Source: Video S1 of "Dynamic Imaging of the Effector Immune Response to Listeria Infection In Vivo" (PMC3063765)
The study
The authors use intravital confocal microscopy of the intact spleen in living, anaesthetised mice to film immune cells in the subcapsular red pulp and test how they behave during infection with the bacterium Listeria monocytogenes (Lm).

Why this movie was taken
To film bacteria arriving from the blood in real time. The mouse is CD11c-EYFP: YFP+ cells (green) are mostly dendritic cells in this region, according to the authors. During acquisition, 10^7 Lm labelled with the dye Bodipy-630 (red) were injected intravenously (retro-orbital). The parts play one after another: first the entire field as a time series, a 14 µm z-stack collapsed into one image (printed clock starting at 00:00:00, scale bar 50 µm); then a zoomed 3D reconstruction of the same data over time; then three 3D reconstructions of z-stacks shown in rotation (1 µm steps; last frame's scale bar 11.1 µm). Rotation in these last parts is a change of viewpoint, not cell movement. The frame interval of this movie is not stated; the moment of injection is not given in the caption.

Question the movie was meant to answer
What happens to blood-borne Lm in the subcapsular red pulp after injection, how do they relate in space to the CD11c-EYFP+ cells, and how do those cells behave before and after?

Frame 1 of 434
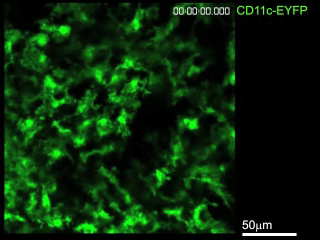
The spleen filters blood, and just under its capsule the red pulp does so through an open circulation: from other work, blood leaves terminal arterioles, percolates through cords of reticular tissue past resident macrophages and dendritic cells, then squeezes into venous sinuses. A blood-borne bacterium such as Lm should therefore meet phagocytes directly. The experiment asks where injected Lm lodge, whether CD11c-EYFP+ cells contact them, and whether those cells change behaviour.

At clock zero the EYFP+ cells already form a dense, nearly continuous network, so bacteria arriving here would rarely be far from one. Many have a bright body with branching, ruffled processes that reach toward neighbours, as expected of dendritic cells sampling their surroundings; others are stretched into thin strands, probably moulded along cords or vessel walls, and a few are rounder. The 14 µm projection makes some overlapping cells look joined. The spaces between them are not empty but hold unlabelled cells and blood; the large gap near the centre, roughly 40 µm across and bordered by EYFP+ cells, may be a sinus or other vessel, though nothing here marks flow or endothelium.

No Lm signal is visible, so this is probably the state before injection. A single frame cannot show whether the cells are moving.

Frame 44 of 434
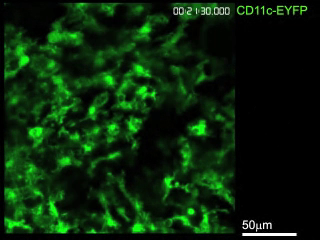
Before any Lm appears, most CD11c-EYFP+ cells behave as residents: over 21.5 minutes their bodies hold position relative to one another while their processes are rebuilt, probably by actin turnover. This is how a stationary dendritic cell could sample the blood and cells percolating past it, and it matches the non-motile, dendrite-extending YFP+ cells reported in naive subcapsular red pulp (PMC4450059). One cell at the edge of the central gap extends a ragged process early on, has largely withdrawn it by about 10 minutes, and loops out a thin, veil-like one at about 20 minutes. A cell below the gap extends a beaded process toward its neighbours. The field's common shift of several micrometres is tissue drift, not migration.

A minority are motile, and they stop and start. A bright, compact cell near the upper left travels roughly 45 µm at nearly 3 µm/min, then halts at about 16 minutes against a branched, anchored cell and stays there. At least one other compact cell enters from the left edge and creeps around the margin of a large ring-shaped EYFP+ structure. These may be a different CD11c+ subset or state.

The central gap persists, so it is a stable structure. With still no Lm signal, this remodelling is a baseline against which to judge infection.

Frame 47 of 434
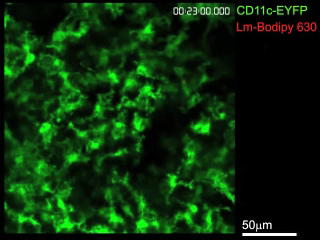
The first Lm may now be reaching the red pulp. At 23:00 one faint Bodipy-630 speck appears beside a thin EYFP+ strand to the right of the dense cluster. It is about the size expected of one or a few bacteria, but too dim to be sure before later frames. The Lm label appears at 22:00, so injection was probably around then. Blood circulates through a mouse in seconds, so arrival within a minute is plausible.

The CD11c-EYFP+ cells show no clear response yet. Many fade at 22:00 and return by 22:30 with their neighbours in the same arrangement, so the spleen probably shifted briefly out of the imaged depth, perhaps as the mouse was handled. They come back brighter than before, so the tissue has probably settled at a slightly different depth, and later brightness or shape differences need care. Cells on the lower left end up displaced by nearly 10 µm, those right of the central gap by only about 4 µm: this graded shift suggests tissue deformation rather than migration.

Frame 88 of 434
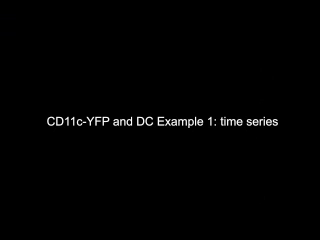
The red pulp catches only a few Lm, and not all stop at once. The speck beside the thin EYFP+ strand was real: it brightens and keeps its place from 23:00 to 43:00, moving only with the tissue. Blood flow would have swept away a free bacterium, so it is probably bound to or inside a cell; its overlap with EYFP is suggestive, but a 14 µm projection cannot separate uptake from stacking.

Other specks creep before they settle. Two below the central gap, in EYFP-poor space, slip about 4–7 µm beyond the tissue drift over their first few minutes; one then stays to 43:00, while the other fades from view. A third, near the upper left, shifts roughly 10 µm in four minutes before resting near EYFP+ material, and a fourth, fainter speck lodges at the right edge. A pace of 1–3 µm/min is far too slow for free flow, so unlabelled cells probably carry them. A left-edge speck seen only from about 24:30 to 26:00 may have left the field. In other work marginal-zone macrophages or CD8− dendritic cells filter injected Lm from the blood (PMC5874739), so few may remain for this layer.

The CD11c-EYFP+ network shows no swarming or general retraction. Anchored cells keep reshaping processes. The compact cell that had halted at 16 minutes sets off again at about 30 minutes and covers roughly 25 µm above the ring-shaped structure, while another skirts its lower side at about 3 µm/min. Such motility was present before Lm, so it need not be a response. Twenty-one minutes may be too short for a collective one. The title card then introduces the zoomed series.

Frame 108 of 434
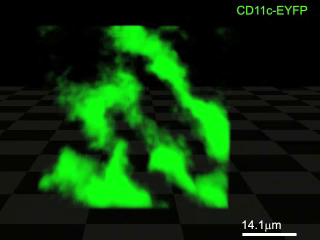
The zoomed reconstruction returns to the CD11c-EYFP+ network, probably at an earlier time, since no Lm signal or label is present; it is the unchallenged state of one small neighbourhood rather than a continuation past 43 minutes.

At this scale the cells form a loose mesh. One blunt process, roughly 10 µm long, rises from a broad cell toward a neighbour without clearly joining it, while a compact body nearby is linked to the cell behind by a faint, ragged sheet, probably thin membrane veils. A third element stretches some 40 µm as a strand, perhaps one elongated cell or several end to end along a cord or vessel. This supports the earlier caution that projection exaggerated joining: gaps of about 5–10 µm remain, wide enough for blood cells and bacteria to pass within reach of a process. The flat outer edges are where the volume was cropped.

One view cannot show movement, and bright rendering hides cell boundaries.

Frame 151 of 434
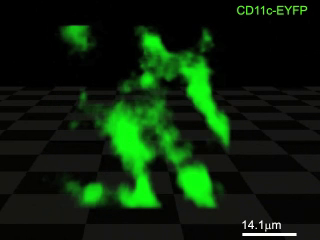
Still without Lm, the anchored CD11c-EYFP+ cells keep rebuilding their contacts while staying in place relative to one another. The blunt process that stopped short of its neighbour soon appears to meet it, and the bridge persists, narrowing to a thin neck before broadening again. Its tip does not simply lengthen: the neighbour also extends downward to meet it. The membranes are probably apposed rather than fused, though this resolution cannot show whether they touch.

The ragged sheet above the compact body changes faster, condensing into a strand, branching, then spreading into a web around a small opening. Actin-driven veil turnover would explain this and keep changing which space the cells sample, but weak signal makes the finest details uncertain.

The bodies shift together by roughly 8–10 µm, so this is mostly tissue drift. It probably also explains much of the lower-left cell's apparent shrinkage and the new cell at the top, as tissue crosses the cropped edges. The long strand's thinner, lacier upper part may be real reshaping or depth drift.

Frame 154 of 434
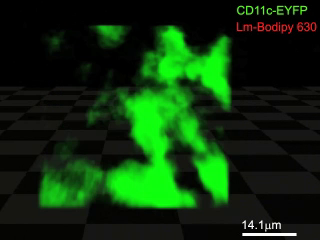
The spleen itself is moving here more than its cells are. As the Lm label appears, the bridge between the two CD11c-EYFP+ cells vanishes, the long strand breaks into beads, and the lower cell nearly disappears. One time point later they are back with their neighbours in the same order. Retraction and regrowth of every process together that fast is unlikely, so the tissue probably left the imaged depth briefly. This matches the dip at 22:00 in the whole field, so the zoom probably replays the same clock from zero, placing us near 23:00.

The neighbourhood then settles about 5–7 µm up and across. The broad lower cell regains its full width, which confirms that its earlier shrinkage was drift. The bridge persists as a narrow neck, so the contact probably survived the jolt.

No Bodipy-630 signal is visible, so any Lm arriving now are outside this volume, too dim, or hidden behind the bright rendering. The cells show no response separable from the displacement.

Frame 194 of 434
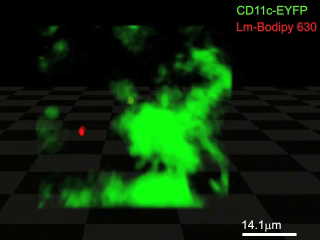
Lm now lodge in this neighbourhood, and at least one comes to lie against EYFP+ material. At 26 minutes on the inferred clock, one Bodipy-630 particle appears in the EYFP-negative space. It can be followed at every time point as it slips about 8 µm beyond the tissue drift over the next five minutes, at under 2 µm/min, and then stays put. That is far too slow for free flow, so it is probably held or carried by an unlabelled cell, perhaps a red pulp macrophage. It takes a mixed tint briefly at 37:30–39:00, perhaps as a thin process passes over it.

A second particle appears at about 28:30 on a small EYFP+ spur above the upper-left margin of the central cell and stays there. Its signal is mostly Bodipy-630 until about 33 minutes and then increasingly mixed with EYFP, as if membrane were closing around it, though see-through rendering could stack the two.

The link between the central and lower cells keeps changing, broad at one time point and split into strands at another, and the long strand thins to a hook. The overall pace of remodelling is no greater than before Lm, and the tissue's shift in depth at injection probably explains part of the central cell's broader look. No cell visibly migrates to the bacteria.

The first particle is the faint speck that dimmed in the whole field, so that dimming did not mean its destruction.

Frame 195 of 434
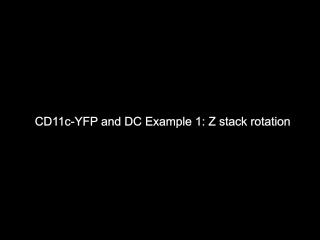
The time series ends with two Lm held in different settings. One lies in EYFP-negative space, about 5 µm or more from the nearest CD11c-EYFP+ cell in this view. The other overlaps EYFP: it now sits at the lower edge of a dim EYFP+ patch, roughly 3 µm from the bright central cell. Its partner may therefore be a fainter neighbour or a thin process of the central cell.

A title card now introduces a rotated z-stack, so the cells and bacteria show nothing new. The title mentions only CD11c-YFP and "DC", probably a slip for Lm. Rotation can test whether the overlap is real: a bacterium touching or inside a cell should stay with it from every angle, whereas one merely stacked in depth should separate. Even then, blurred axial resolution may not distinguish an engulfed bacterium from one wrapped by membrane. The example may not be this same cell or time.

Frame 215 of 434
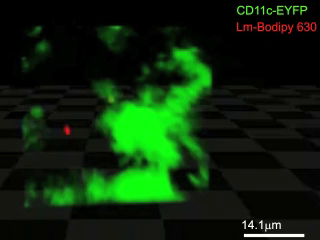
The same neighbourhood returns at the last time point of the series, 43 minutes: the broad central CD11c-EYFP+ cell, the cell below it and the hooked strand keep exactly their final arrangement around two Lm. Nothing new has happened to the cells.

One Lm particle, about 1.5 by 2.5 µm and so one or a few bacteria after blur, lies roughly 5 µm from a dim EYFP+ cell and 7 µm from the central cell. Something unlabelled, perhaps a macrophage or reticular cell, probably holds it. The other stays at the lower edge of the dim EYFP+ patch, about 3 µm from the central cell's bright body. Its mixed signal fits Lm under or within thin membrane, but this single angle cannot yet separate that from stacking.

Between the central and lower cells, fine strands coexist with a thicker link at one side.

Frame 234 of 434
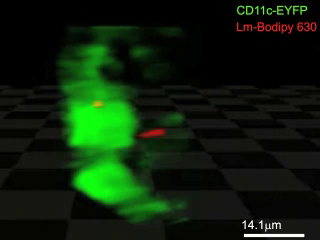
The two Lm turn out to have different relations to the CD11c-EYFP+ cells. Turned side-on, the particle in EYFP-negative space crosses in front of the central cell without taking on its signal, then separates, so that overlap is only stacking. An unlabelled cell therefore remains its likeliest holder.

The other particle stays beside EYFP+ material from every angle, which supports real contact. However, its Bodipy-630 signal becomes more distinct as the far side turns into view. The bacterium therefore probably lies at the surface of the dim process, or under thin membrane, rather than deep in a cell body. It also sits near the end of the imaged depth, so material beyond could be missed.

My size of 1.5 by 2.5 µm for the separate particle missed its depth, about 8 µm. Axial blur probably explains much of this, though several bacteria in a row, or movement during the scan, could contribute. The cells' slab-like sides similarly reflect blur and the shallow stack, about 12 µm deep.

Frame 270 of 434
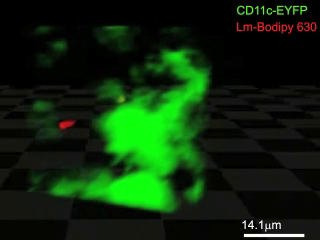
The two Lm and the CD11c-EYFP+ cells do nothing new, because only the viewpoint turns, but the side views strengthen the contrast between the bacteria. The view from directly behind mirrors the first and adds little: the separate particle again lies clear of EYFP, about 5 µm from the central cell. Toward edge-on it takes a mixed tint, disappears behind the cells and emerges unmixed, which again makes its overlap stacking.

The other particle stays with the dim EYFP+ patch. Its Bodipy-630 signal is strong from behind and weak now that EYFP lies in front, and edge-on it sits at one face of the imaged slab. This fits attachment to a surface or cover by thin membrane, but cannot establish uptake. It now appears only 1–2 µm from the central cell, closer than my 3 µm, so that cell remains a possible partner.

From behind, fine strands and a thicker side link still join the central and lower cells in this frozen moment.

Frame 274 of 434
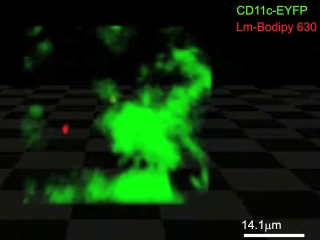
The cells and the two Lm do nothing new here. The turn returns to the starting view, and the unchanged arrangement confirms that this is one frozen moment.

Face-on, the separate Lm shortens from almost 4 µm to about 1.5 by 2.5 µm, so its extra length lies along depth. That favours axial blur over a long row of bacteria, though a few stacked in depth remain possible. It still lies in EYFP-negative space, about 4 µm from a dim EYFP+ cell and 6–7 µm from the central cell. The other Lm keeps its mixed signal at the lower edge of the dim patch, still compatible with thin covering membrane but not proof of uptake.

The central CD11c-EYFP+ cell's fine architecture is clearest here: several strands about 1 µm wide reach toward the lower cell beside the thicker link, and on the far side a slender process, roughly 14 µm long, descends to a hooked tip. Neither Lm lies on these processes, so nothing suggests that they are directed at bacteria.

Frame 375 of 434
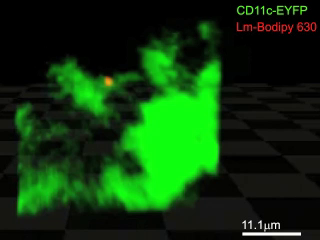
Lm also lodge inside the outline of CD11c-EYFP+ cells, as a second example shows. After its title card, a full rotation of another cell group has one Bodipy-630 spot, about 3 by 4 µm and larger than the earlier ones, so perhaps a small group of bacteria. It lies within a dim, elongated EYFP+ strand about 4 µm wide, filling its width with EYFP continuing on both sides. Through the turn the spot never leaves the strand, passing only behind a bright compact cell at one quarter-turn. This is the strongest case yet for Lm wrapped or taken up by an EYFP+ cell. Side-on, however, the spot stretches about 7 µm along depth and reaches one face of the stack, so it could still lie on the strand's surface.

A third group then appears, so the changed shapes are not the earlier cells moving; its place and time in the infection are also unknown. One Lm, about 2 µm across and so one or a few bacteria after blur, lies beside a dim, elongated EYFP+ cell roughly 14 µm long. It sits where a process 1–2 µm thick leaves that cell's flank and reaches toward a neighbour. Its mixed signal fits a bacterium held on a process or under thin membrane, but from one angle stacking remains possible.

The very bright EYFP+ mass, about 7 µm away, is probably one large cell or several merged by saturated rendering. It could hide Lm inside, so the single visible bacterium is a minimum.

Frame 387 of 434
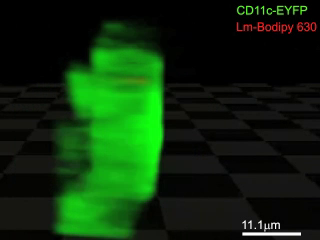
The cells and the single Lm do nothing new, because only the viewpoint turns, but the turn narrows down where the bacterium sits. It stays level with the thin process and clear of the top of the bright EYFP+ mass throughout, so that mass has not engulfed this Lm. Early in the turn it still borders the process and the flank of the dim cell, which supports true proximity. Its separation from the dim cell's outer edge then grows even as the scene foreshortens, so Lm lies at a particular depth along a cell that extends well through the stack.

Near edge-on, Bodipy-630 fades behind or among EYFP from several cells now lined up, so this overlap says nothing about uptake. The Lm spot stretches to about 5 µm along depth while staying about 1 µm thick, mostly axial blur, as in the earlier examples. The turn is not yet quite edge-on, so whether Lm lies deep in the stack or at one face, where material beyond would be missed, is still open.

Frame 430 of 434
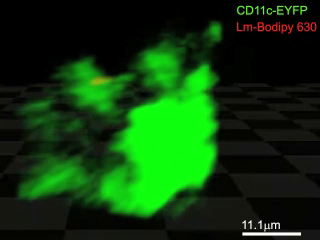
The cells and the single Lm again form one frozen moment, and a nearly full turn keeps the bacterium close to the dim CD11c-EYFP+ cell. At the first edge-on view the Lm streak reaches one face of the imaged slab, so material beyond it could be missed. From directly behind, it sits on the thin process beside that cell's flank. Because that view mirrors the front, it adds little; the oblique views matter more, and in them Lm shifts between the process and the flank without separating from both. This makes true contact likely, most probably at the root of the process. At the second quarter-turn EYFP in front hides it completely.

Bodipy-630 stays mixed with EYFP whenever it is visible, which fits Lm wrapped by a process or held just inside the cell's edge. In the present oblique view it overlaps the flank, but see-through rendering and axial blur could produce the same mixture, so internalisation remains unproven.

No second Lm emerges from behind the bright mass, although its saturated interior could still hide one. Roughly 16 by 25 µm across, that mass is probably more than one cell.

Together, the examples show blood-borne Lm lodging both against EYFP+ cells and apart from them. A still volume cannot tell whether the cell caught Lm locally or reached out to it.

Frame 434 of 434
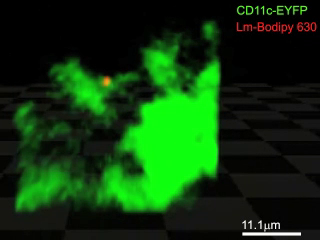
The cells and the single Lm are unchanged as the turn returns to the face-on view, but the bacterium's setting is clearest here. It sits in the notch where the thin process meets the dim CD11c-EYFP+ cell's flank, bordering both. Its spot shortens from about 4 µm to roughly 2 µm across and its Bodipy-630 signal becomes more distinct. Axial blur therefore probably produced much of the flank overlap seen in the oblique view, and Lm held at the surface or under thin membrane now looks likelier than Lm deep inside, though uptake remains possible.

The bright mass ends in a straight, cropped side, so its size is a minimum. A dim spot about 1 µm wide within it could be a vacuole or a gap between cells, but shows no Lm signal.

Overall, a few blood-borne Lm lodge within minutes inside the outline of, beside or apart from a largely anchored CD11c-EYFP+ network, with no collective response visible by 43 minutes.

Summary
The splenic red pulp filters blood through open spaces lined and crossed by phagocytes. Here CD11c-EYFP+ cells, mostly dendritic cells, form a loose mesh with gaps of about 5–10 µm. From 0 to 21:30, before any Lm signal, most hold position while rebuilding processes and veils, probably by actin turnover; a few compact cells travel at roughly 3 µm/min, stopping and restarting. The Lm label appears at 22:00, when the tissue briefly shifts out of the imaged depth, and the first faint speck, at 23:00, is confirmed later. A few Lm lodge over the next minutes: one keeps its place to 43:00, while others slip several micrometres before settling, so something holds or carries them against flow. The anchored network neither swarms nor generally retracts, and in the zoomed replay it remodels no faster than before. The rotated stacks are frozen moments: one Lm lies in EYFP-negative space, two border dim EYFP+ material, and one lies within the outline of an elongated EYFP+ strand.

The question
Partly answered. Lm arrive and lodge within minutes (frames 47–87), though the injection time is only inferred. Some probably contact EYFP+ cells: one stays beside a dim patch through rotation (frames 215–274), one stays within an elongated strand from every angle where it is visible (frames 295–350), and one sits where a process meets a dim cell's flank (frames 375–434). Another lies apart, so capture need not involve EYFP+ cells (frames 160–274). Uptake is likeliest in the strand but unproven, because axial blur and see-through rendering mix the signals and all three EYFP-associated Lm reach a face of their stack. Before Lm, cells are mostly anchored with active processes (frames 1–44); afterwards no collective response is visible by 43 minutes (frame 87). Few bacteria, a depth shift at injection and short follow-up limit the comparison.

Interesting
1. Several Lm creep 4–10 µm beyond tissue drift in their first minutes and then stop (frames 51–66; one followed in zoom, frames 160–171). Unlabelled phagocytes may carry them, or they may roll along a wall; moderately unsure. Label F4/80+ macrophages and neutrophils, image faster, and repeat after macrophage depletion.

2. All three EYFP-associated Lm in the rotated stacks lie in or beside dim, thin or elongated EYFP+ cells, not bright bodies (frames 274, 295–350, 434). CD11c-low macrophages, or sampling processes, might catch Lm. Low confidence: there are three chosen cases, and saturated cells could hide bacteria. Compare many Lm with randomised positions, use unsaturated imaging, and stain for subset markers and for outside versus internal bacteria.

3. A compact EYFP+ cell travels about 45 µm, parks against an anchored cell from about 16 to 30 minutes, then leaves (frames 1–74), while others skirt a ring-shaped structure. They could be a patrolling subset, such as monocyte-derived or NK cells. Motility is clear, identity unknown, and the departure cannot be tied to Lm. Track them in 3D in CX3CR1 or NKp46 reporter mice.

